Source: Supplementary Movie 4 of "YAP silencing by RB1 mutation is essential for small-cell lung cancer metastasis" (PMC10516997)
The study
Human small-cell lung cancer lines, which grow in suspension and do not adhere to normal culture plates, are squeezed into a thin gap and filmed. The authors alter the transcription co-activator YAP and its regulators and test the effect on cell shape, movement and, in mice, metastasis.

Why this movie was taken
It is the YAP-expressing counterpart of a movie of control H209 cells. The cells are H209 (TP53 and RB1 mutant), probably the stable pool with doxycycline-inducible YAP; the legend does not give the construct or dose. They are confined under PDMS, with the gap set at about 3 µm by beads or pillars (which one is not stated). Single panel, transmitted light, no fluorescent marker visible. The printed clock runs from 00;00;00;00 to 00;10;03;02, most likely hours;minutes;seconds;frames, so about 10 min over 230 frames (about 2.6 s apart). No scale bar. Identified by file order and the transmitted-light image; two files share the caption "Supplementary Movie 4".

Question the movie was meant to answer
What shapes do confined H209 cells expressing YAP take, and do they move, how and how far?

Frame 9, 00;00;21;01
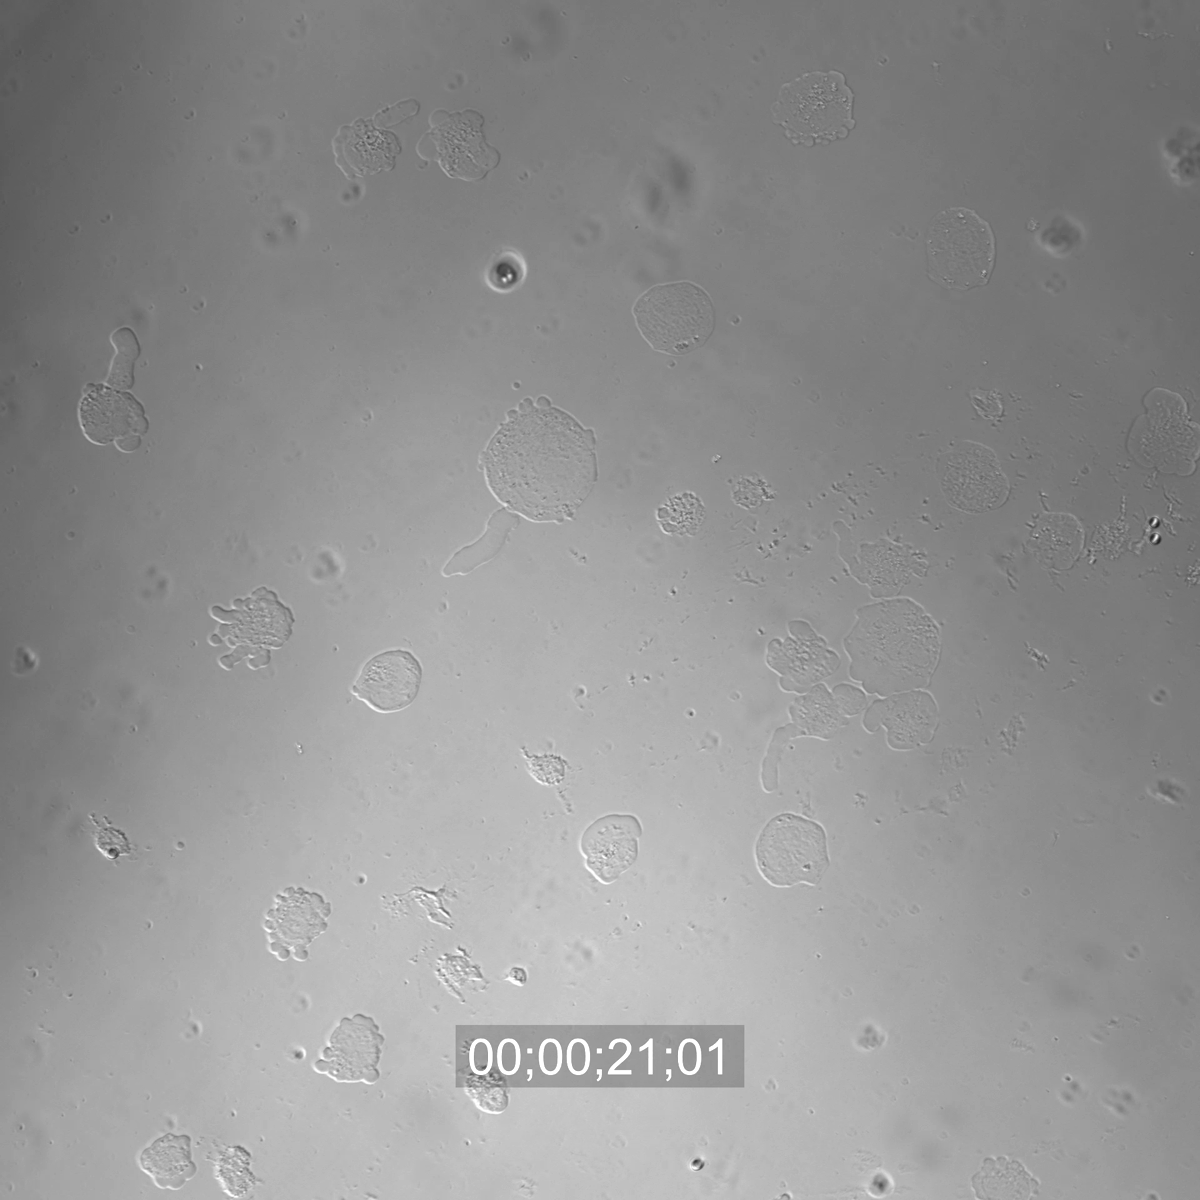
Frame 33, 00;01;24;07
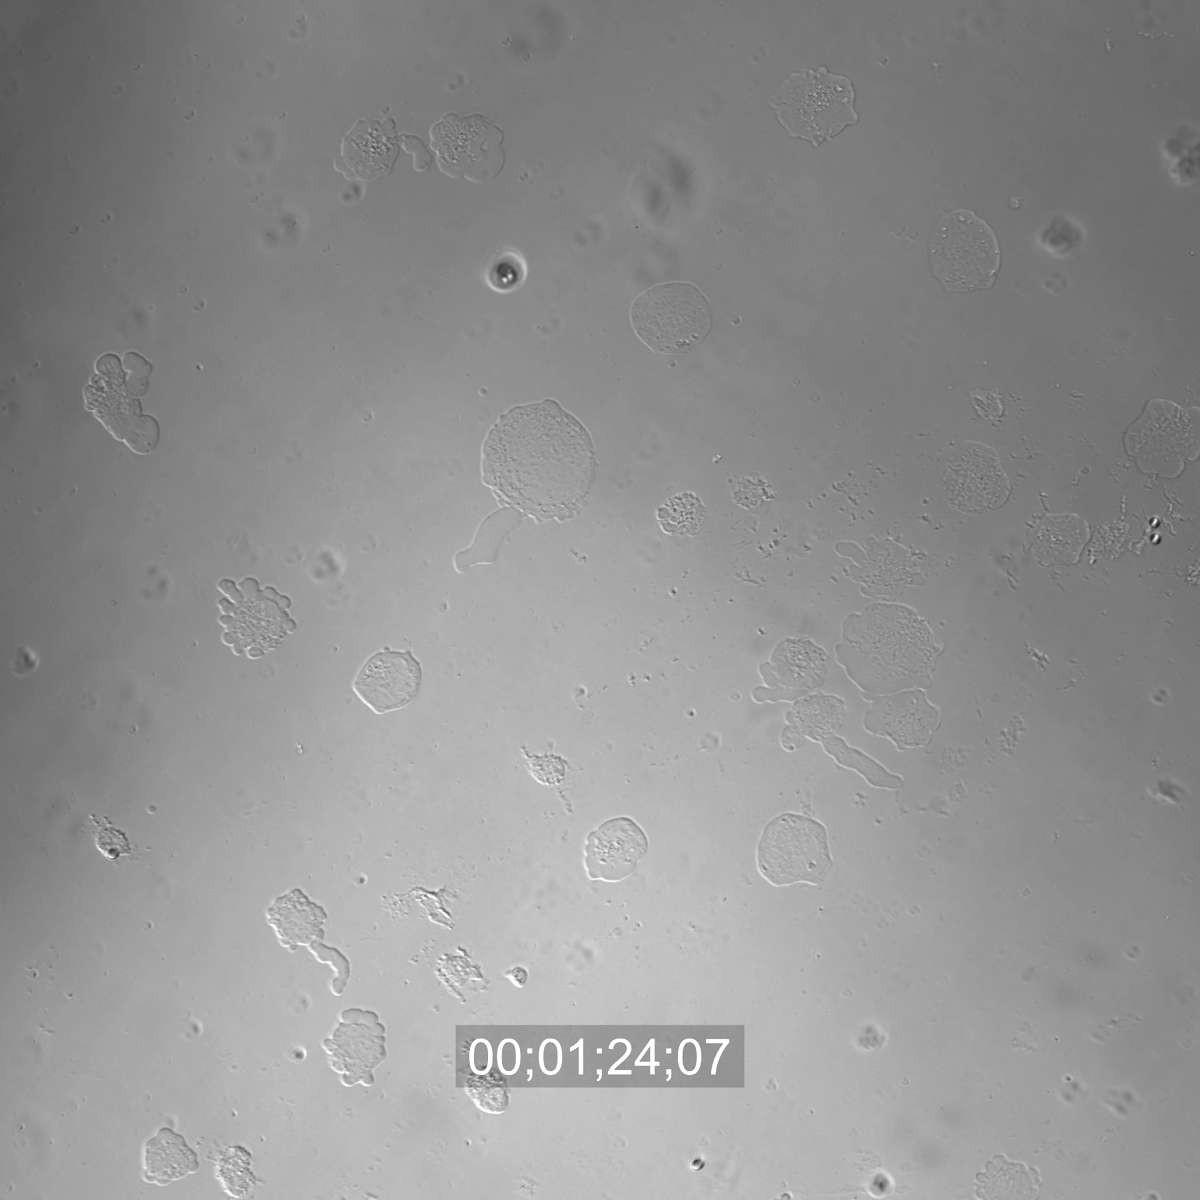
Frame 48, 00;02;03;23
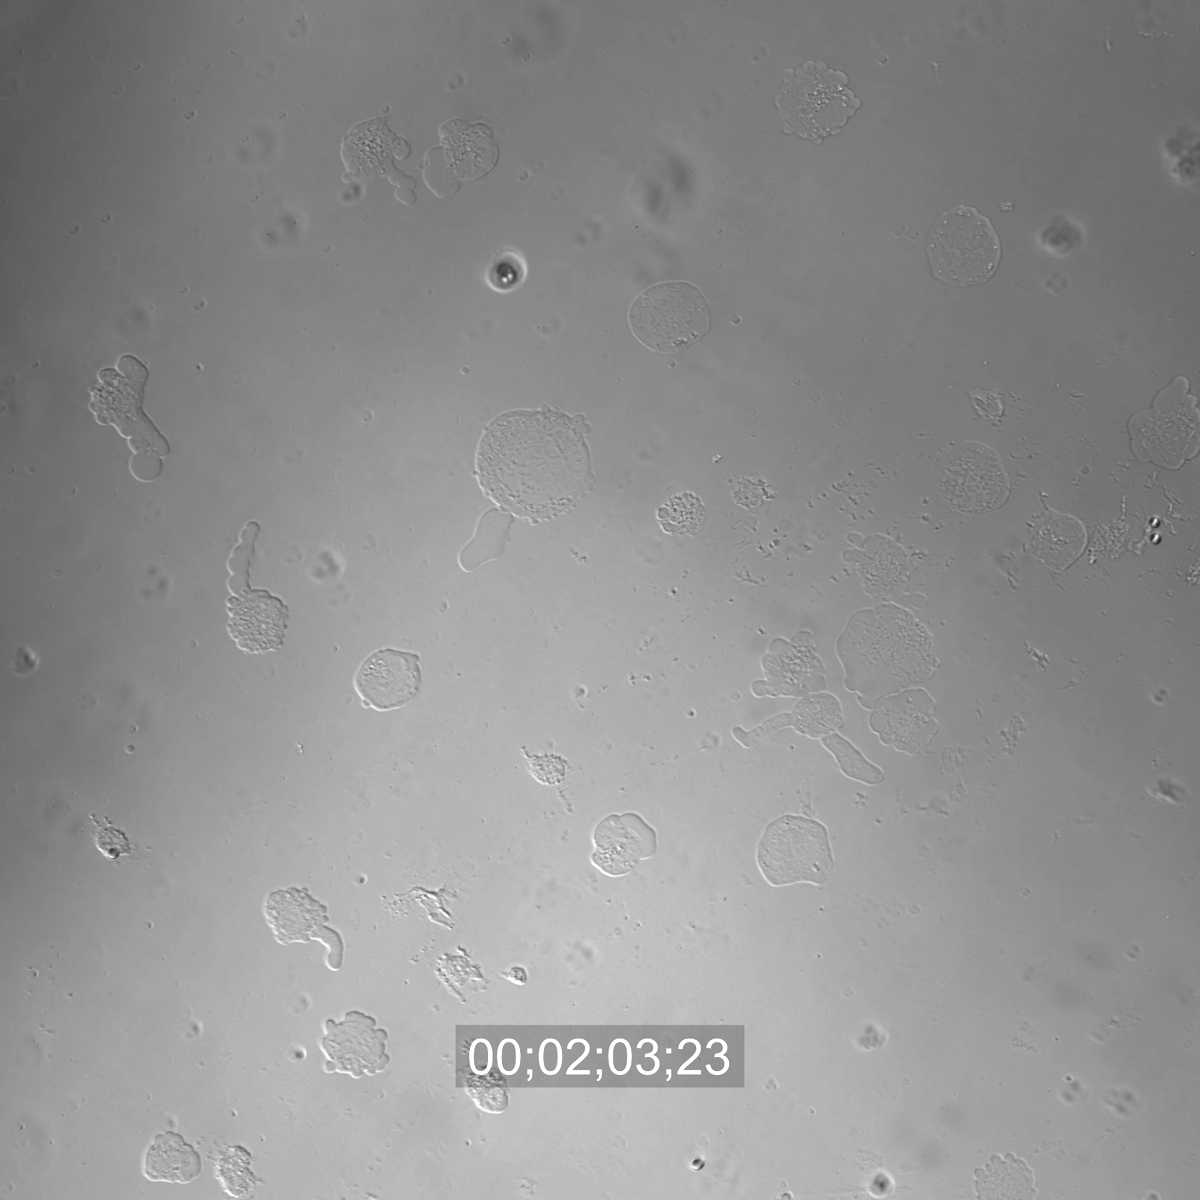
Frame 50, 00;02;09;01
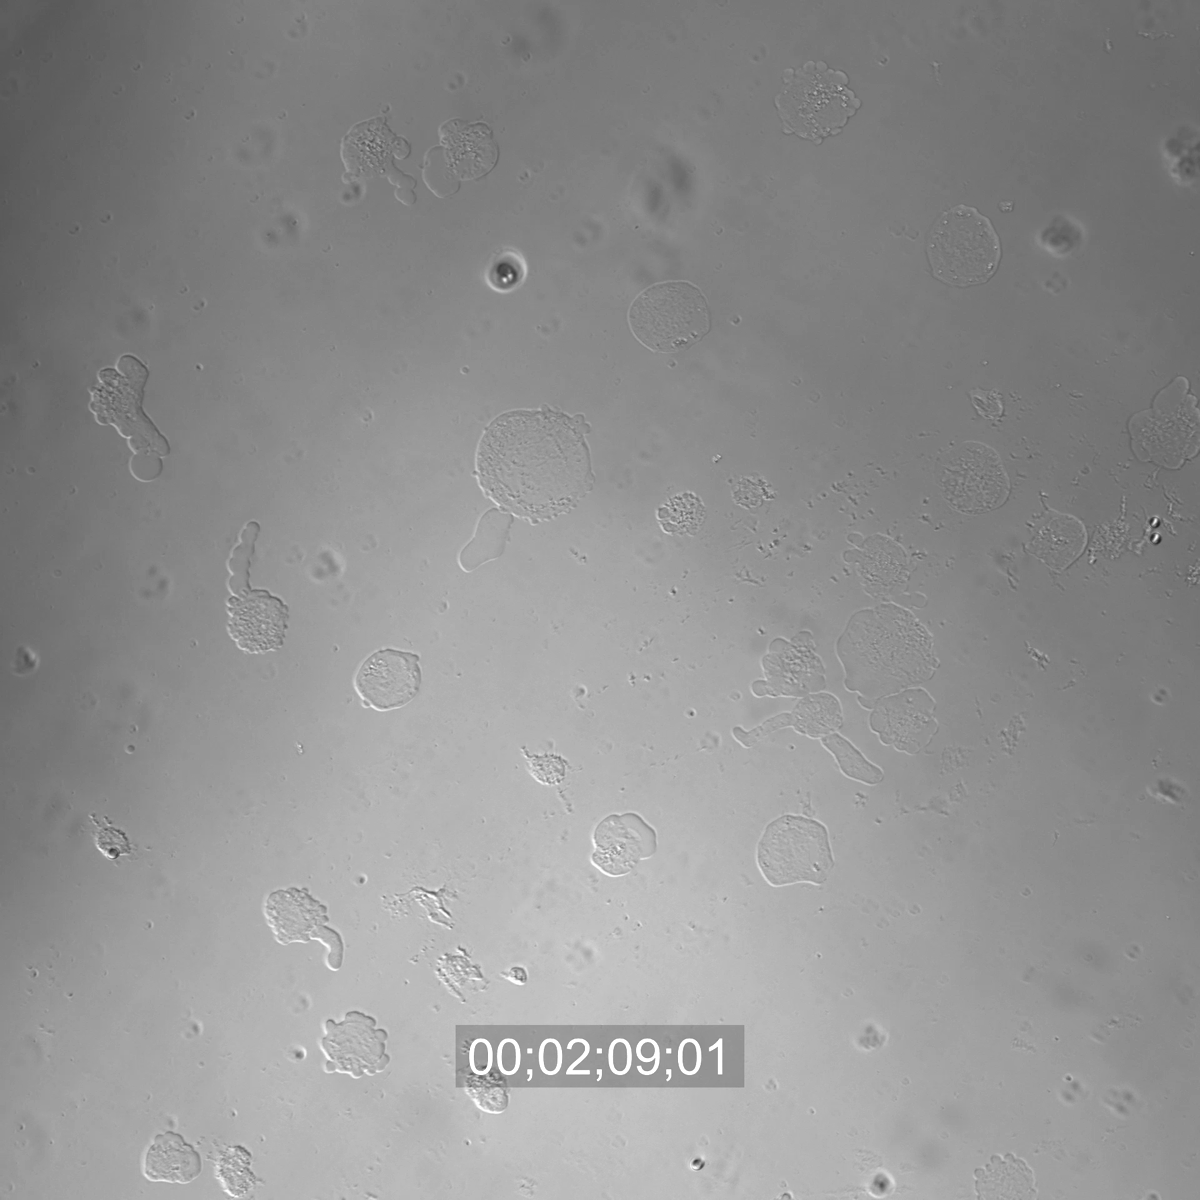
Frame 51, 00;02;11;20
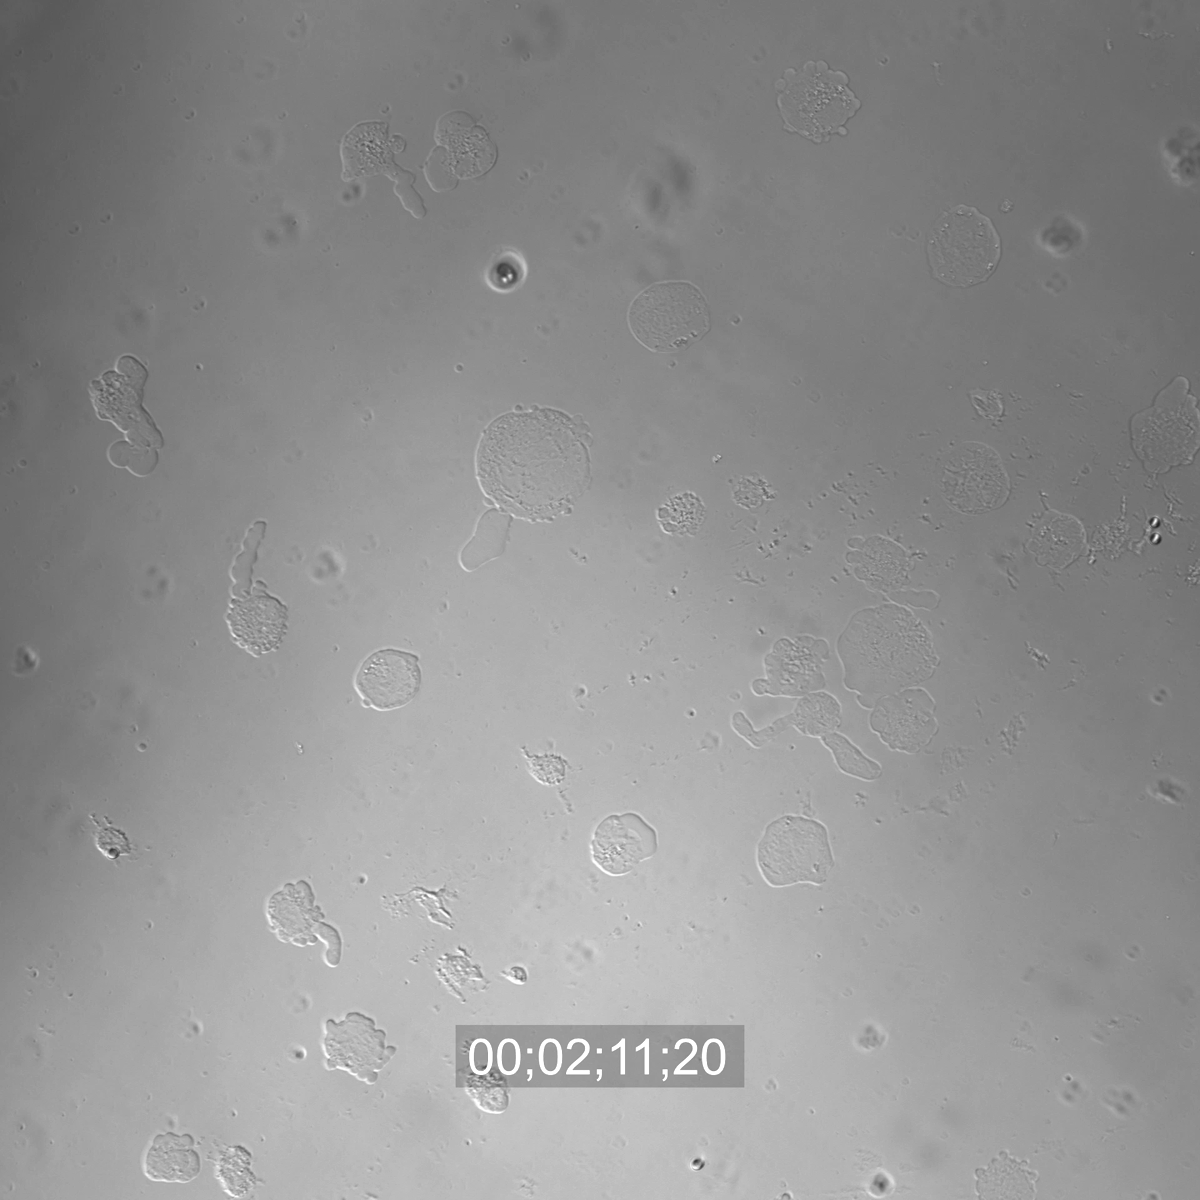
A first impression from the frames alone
One clear bulge circulates round a confined cell in a constant direction, lap after lap. Seen: an organelle-poor crescent bounded by an inner arc moves right margin, lower margin, left, top, with granules refilling each site it leaves. Earlier tracking gave about 90-95 s per lap, regular until nearly 7:00, then less regular with two bulges. Known: circus movements occur in other blebbing cells. Inference: membrane peels from the cortex at one edge while cortex rebuilds at the other. A constant handedness over several laps means the wave remembers its direction, perhaps because freshly healed cortex is refractory. The bleb-ringed neighbours in the same gap behave quite differently.

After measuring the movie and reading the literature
A circling bleb that later reverses direction
In one of six tracked lung-cancer cells in this film, squeezed and expressing YAP, a clear bulge runs around the cell edge four times in about six minutes, and then a new bulge runs most of the way round in the other direction.

What could not be tested comes first. The movie has no actin, myosin or membrane marker, only one cell circulates, and several source figures of confined cells (Supplementary Fig. 2 image, Fig. 4f-g, Fig. 6a) were left unopened.

In one of six cells tracked here, a bulge really does travel round the rim. A smooth crescent, free of granules and bounded by an inner arc, moves clockwise on screen, and granules fill back in behind it. Edge speed plotted against angle over 153 unique exposures shows one dominant outward-moving front. It passes the screen top at 4, 88, 184, 276 and 380 s: four laps averaging 94 s. The directional bias over 20-390 s exceeds all 500 time-shuffled versions. Debris is still and granules turn only about 60-70 degrees in the film, so the cell is not simply spinning.

The constant direction fails within the reader's frames. At about 395 s, with the top bulge still out, a new front starts at the left and runs about 234 degrees the other way in 44 s. The circulation is also less clean than described: it hops and pauses, a separate bud starts ahead at 308-316 s, neighbour-lag correlation is only 0.38, and after 450 s direction is mixed. A first, cruder texture trace found only 2.8 net turns.

The best reading is circus movement, a known style of blebbing in which detachment spreads sideways while cortex re-forms behind. That is inferred from shape and motion. Direction belongs to an episode, not to the cell. Refractory cortex is untested; the reversed front started where the clockwise one had passed only about 35 s earlier, so any refractory time there is short. Pressure passing to a neighbour, or the shape of the notch beside a bulge, explains direction as well.

Five of five other tracked cells in this film, and two of two round cells in the control film, showed no persistent laps, though short runs could be missed and brief biased windows occur. The F-actin YAP cell shows many small blebs. No YAP link can be drawn.

The searched text, supplement and review file do not mention it; Fig. 2 has only stills. The nearest paper opened, a bleb review, covers the pressure physics but returned no circling bleb. The circus-movement papers I recall could not be read, and may already describe reversals. This is a well-measured single case of a known kind; the reversal is its useful detail.

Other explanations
(1) Whole-cell rotation carrying a fixed bulge: granules turn only about 60-70 deg; about 0.02. (2) Independent random blebs that look like laps: against for 20-390 s, plausible after 450 s; about 0.04 for the first part. (3) Actin-driven protrusion wave: clear, quickly inflated bulge argues against; no actin image of this cell; about 0.05. (4) Frame repeats, drift, focus: duplicates removed, drift small. Within bleb propagation, the direction-setting mechanism is open: refractory cortex about 0.3; pressure passed from a collapsing bulge to its neighbour about 0.35 (left margin retracts while the top inflates); geometry or tension favouring the notch beside the last bulge, about 0.35. A continuous peeling front that pauses and a sequence of separate neighbouring blebs cannot be told apart at 3.9 s; the hops favour the latter as a description, and this is partly one of the reader's own refuting outcomes.

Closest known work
Nearest opened: PMC3989058 (passages), a bleb review: pressure-driven blebs, and relief of pressure by a bleb slowing growth elsewhere on the perimeter in some cells but not others; same physics, but no match to circus, circular or rotating blebs. Left as new relative to it: one confined SCLC cell with a lap time (94 s) and a reversal. Also opened by keyword: PMC9337749, PMC4632591, no matches; PMC6414319, dynamic blebs in human embryonic stem cells with cortical ruptures under blebs, no circulation in the passages. Abstracts only: PMC4522647 and PMC4328143, large leader or stable blebs that drive migration, a fixed pole rather than a circling one; PMC5532237, geometry and tension choose bleb sites in Dictyostelium. Recalled, not tested: circus movements in amphibian and fish embryo cells and bleb propagation in melanoma cells; PMC2242777 was tried and is not in the open collection. Reversals may well be described there.

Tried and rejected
The texture-phase angle trace gave 2.8 net turns; debris in the mask and the coarse granule cluster biased it, so it was replaced by a shortest-path outline and edge velocity, checked by overlay. Comparison cells in a check were misplaced (outlines off the cells); discarded and redone in a check. In a check, short windows in other cells reach -0.42 (big cell), -0.31 (spiky2) and -0.32 (S1b), similar in size to the target's +0.43 for 150-300 s; the index alone in a single window is therefore not diagnostic, and the claim rests on the continuous multi-lap track. Outlines clip long protrusions of bleb-ringed cells, so short runs there could be missed. Body rotation and purely random blebbing were rejected for 20-390 s.

